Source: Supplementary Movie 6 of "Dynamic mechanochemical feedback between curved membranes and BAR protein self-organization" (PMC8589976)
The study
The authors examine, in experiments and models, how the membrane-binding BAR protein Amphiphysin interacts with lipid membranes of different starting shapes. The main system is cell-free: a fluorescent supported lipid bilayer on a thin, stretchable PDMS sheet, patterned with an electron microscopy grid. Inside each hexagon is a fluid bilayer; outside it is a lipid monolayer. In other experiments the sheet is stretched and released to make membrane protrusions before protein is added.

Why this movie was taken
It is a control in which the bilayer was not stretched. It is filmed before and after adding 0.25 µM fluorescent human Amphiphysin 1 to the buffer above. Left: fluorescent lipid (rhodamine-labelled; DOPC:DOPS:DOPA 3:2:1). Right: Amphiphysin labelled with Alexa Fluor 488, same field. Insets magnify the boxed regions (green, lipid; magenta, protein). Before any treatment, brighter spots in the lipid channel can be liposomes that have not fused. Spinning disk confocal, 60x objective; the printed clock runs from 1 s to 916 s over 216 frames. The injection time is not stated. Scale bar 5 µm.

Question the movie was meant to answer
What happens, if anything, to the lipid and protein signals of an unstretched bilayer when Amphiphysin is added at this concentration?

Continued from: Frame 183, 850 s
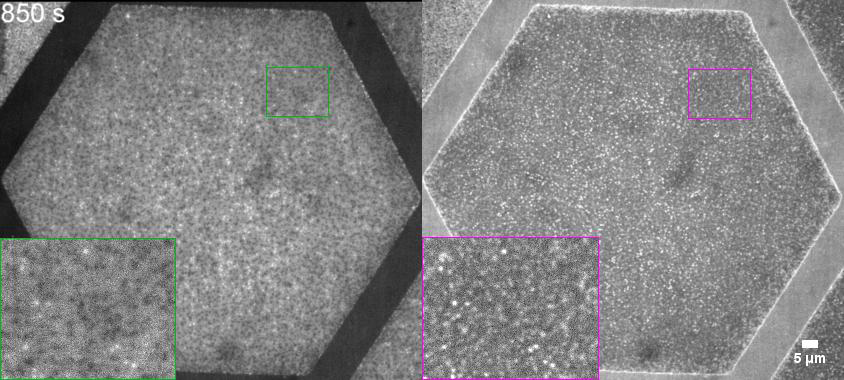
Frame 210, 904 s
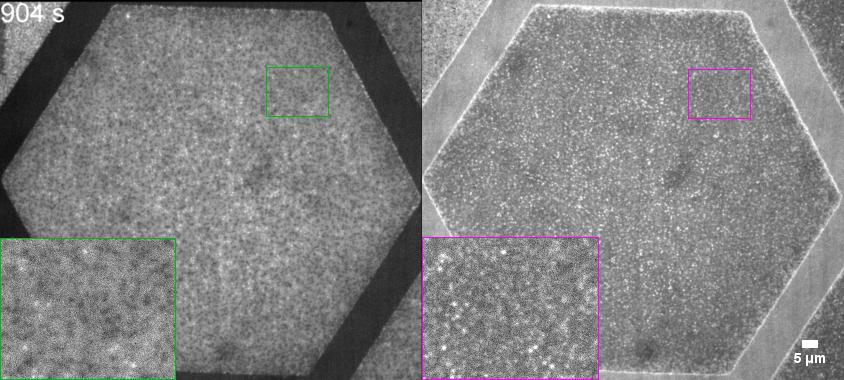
Amphiphysin appears close to a plateau on the unstretched bilayer. From 850 to 904 s its puncta and interior show no lasting gain. Protein and lipid signals dip together around 874 s and largely recover by 878 s, so that swing is illumination or focus rather than unbinding. The monolayer, however, creeps up relative to the bilayer interior, by about 4 per cent, so dimers are probably still loading slowly there. Binding and unbinding on the bilayer may now nearly balance, or its sites may be close to full, but 54 s is too short to be sure.

The clusters in their new arrangement are anchored: most hold their places, the brightest of them on liposome-like lipid spots. The lipid mottling also persists, which freely diffusing lipid could not maintain in a fluid bilayer. Fixed support roughness, trapped liposomes, anchored protein or shallow bends could all produce it.

Lipid brightness recovers after each dip, so there is no lasting lipid loss. About 14 min after injection, the bilayer is still continuous. Dimers at 0.25 µM have bound and clustered without forming resolved tubes, although bending below optical resolution remains possible.

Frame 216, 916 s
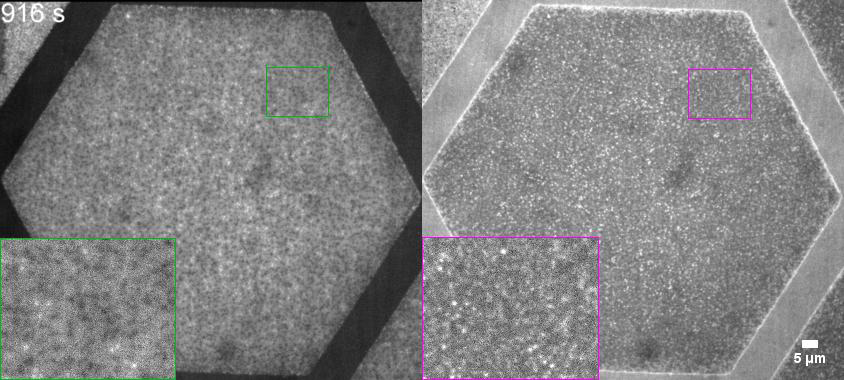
Amphiphysin and the membrane do not visibly change over these last 12 s. The bilayer's puncta and edge line hold their level, the monolayer stays brighter than the bilayer interior, and the brightest clusters in the close-up keep their places. This fits the near-plateau proposed at 904 s but is too short to confirm it. Dimers may still exchange with the buffer unseen. The lipid brightness wavers by up to about 15 per cent without lasting loss.

The unstretched control therefore ends with protein bound but no large-scale remodelling. Over many minutes, 0.25 µM Amphiphysin has collected along the bilayer edge, first at dim lipid spots and later most strongly at liposome-like ones, while the bilayer remains continuous, with no resolved tubes. The finer lipid mottling has grown stronger, most where dimers clustered early, so some local lipid displacement or shallow bending is likely. Probably adhesion, tension and bending stiffness outweigh the bending force of the dimers at this coverage, and there are no compression-made protrusions to offer ready curvature. Simulations likewise find that tension weakens the mutual assembly of N-BAR proteins [PMC4455092]. Fluorescence alone cannot exclude buds beneath the puncta.

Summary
Amphiphysin dimers bind charged lipids and can bend membrane when crowded; here they met a flat, supported bilayer without compression-made protrusions. Injection was labelled by 43 s. A diffuse signal, probably mostly dissolved protein, flooded the field at 46 s, peaked near 49 s and fell below detection by 67 s. No bound protein was detectable until a faint trace appeared along the lower bilayer edge, from about 199 to 229 s. The dimers then outlined the hexagon and dotted its interior by 310 s, resolving into clusters by 334 to 361 s. These clusters lay preferentially on fine dim spots in the lipid that existed before injection, avoided the bright liposome-like spots, and held their places while loading slowly to 544 s. Larger swings of the whole protein channel were mostly haze shared with the monolayer. By 850 s bilayer, edge and monolayer were much brighter, the monolayer most, and the strongest clusters had shifted to the liposome-like spots. Bilayer protein then stayed near a plateau to 916 s, with the monolayer still creeping up. The bilayer remained continuous, with stronger fine mottling and no resolved tubes.

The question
The movie answers most of it. Amphiphysin at 0.25 µM does bind the unstretched bilayer, slowly, as clusters and an edge line: compare the black channel at 229 s, apart from its faint edge trace, with 442 and 916 s. The brightness at 46 to 61 s should not be counted as binding. The lipid shows no large-scale remodelling: the bilayer at 916 s is continuous, within the same border as at 1 s, without resolved tubes, although tubes are readily seen in the stretched experiments. It does change subtly. Fine lipid contrast rises by about 40 per cent, from roughly the time protein becomes detectable, and dim spots that gathered protein deepen by more than half, against about 15 per cent for equally dim spots with little protein. This is far less than at 5 µM, where the authors' unstretched control fills with bright lipid spots soon after injection. Overall lipid brightness only fluctuates. Whether the local change is displacement of labelled lipid, thinning or bending below optical resolution remains undetermined, as do the amount bound and the true plateau.

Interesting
First, Amphiphysin changes its preferred sites. Early clusters sit on dim lipid; by 850 s the brightest sit on liposome-like spots it had avoided. I am confident of both associations, though a focus offset between channels could colour them. Dim spots may be small gaps or poorly packed places where helices insert easily. The gap between 544 and 850 s hides the transition; filming through it, with FRAP and atomic force microscopy, would test exchange and topography.

Second, Amphiphysin first appears to favour the bilayer, but by 850 s the monolayer is brighter than the average bilayer interior, and it keeps gaining relative to it. Helices might insert into the single leaflet, or protein might adsorb nonspecifically. The reversal is clear, but its cause is uncertain. Washing out free protein, helix-deletion mutants and a neutral-lipid monolayer would help.

Third, dimers collect early and strongly at the bilayer edge, perhaps at curved or poorly packed lipid. If the dim spots are tiny gaps, edge and clusters could be the same kind of site. The enrichment is certain; that origin is a guess. A curvature-insensitive, charge-binding protein would be a useful comparison.

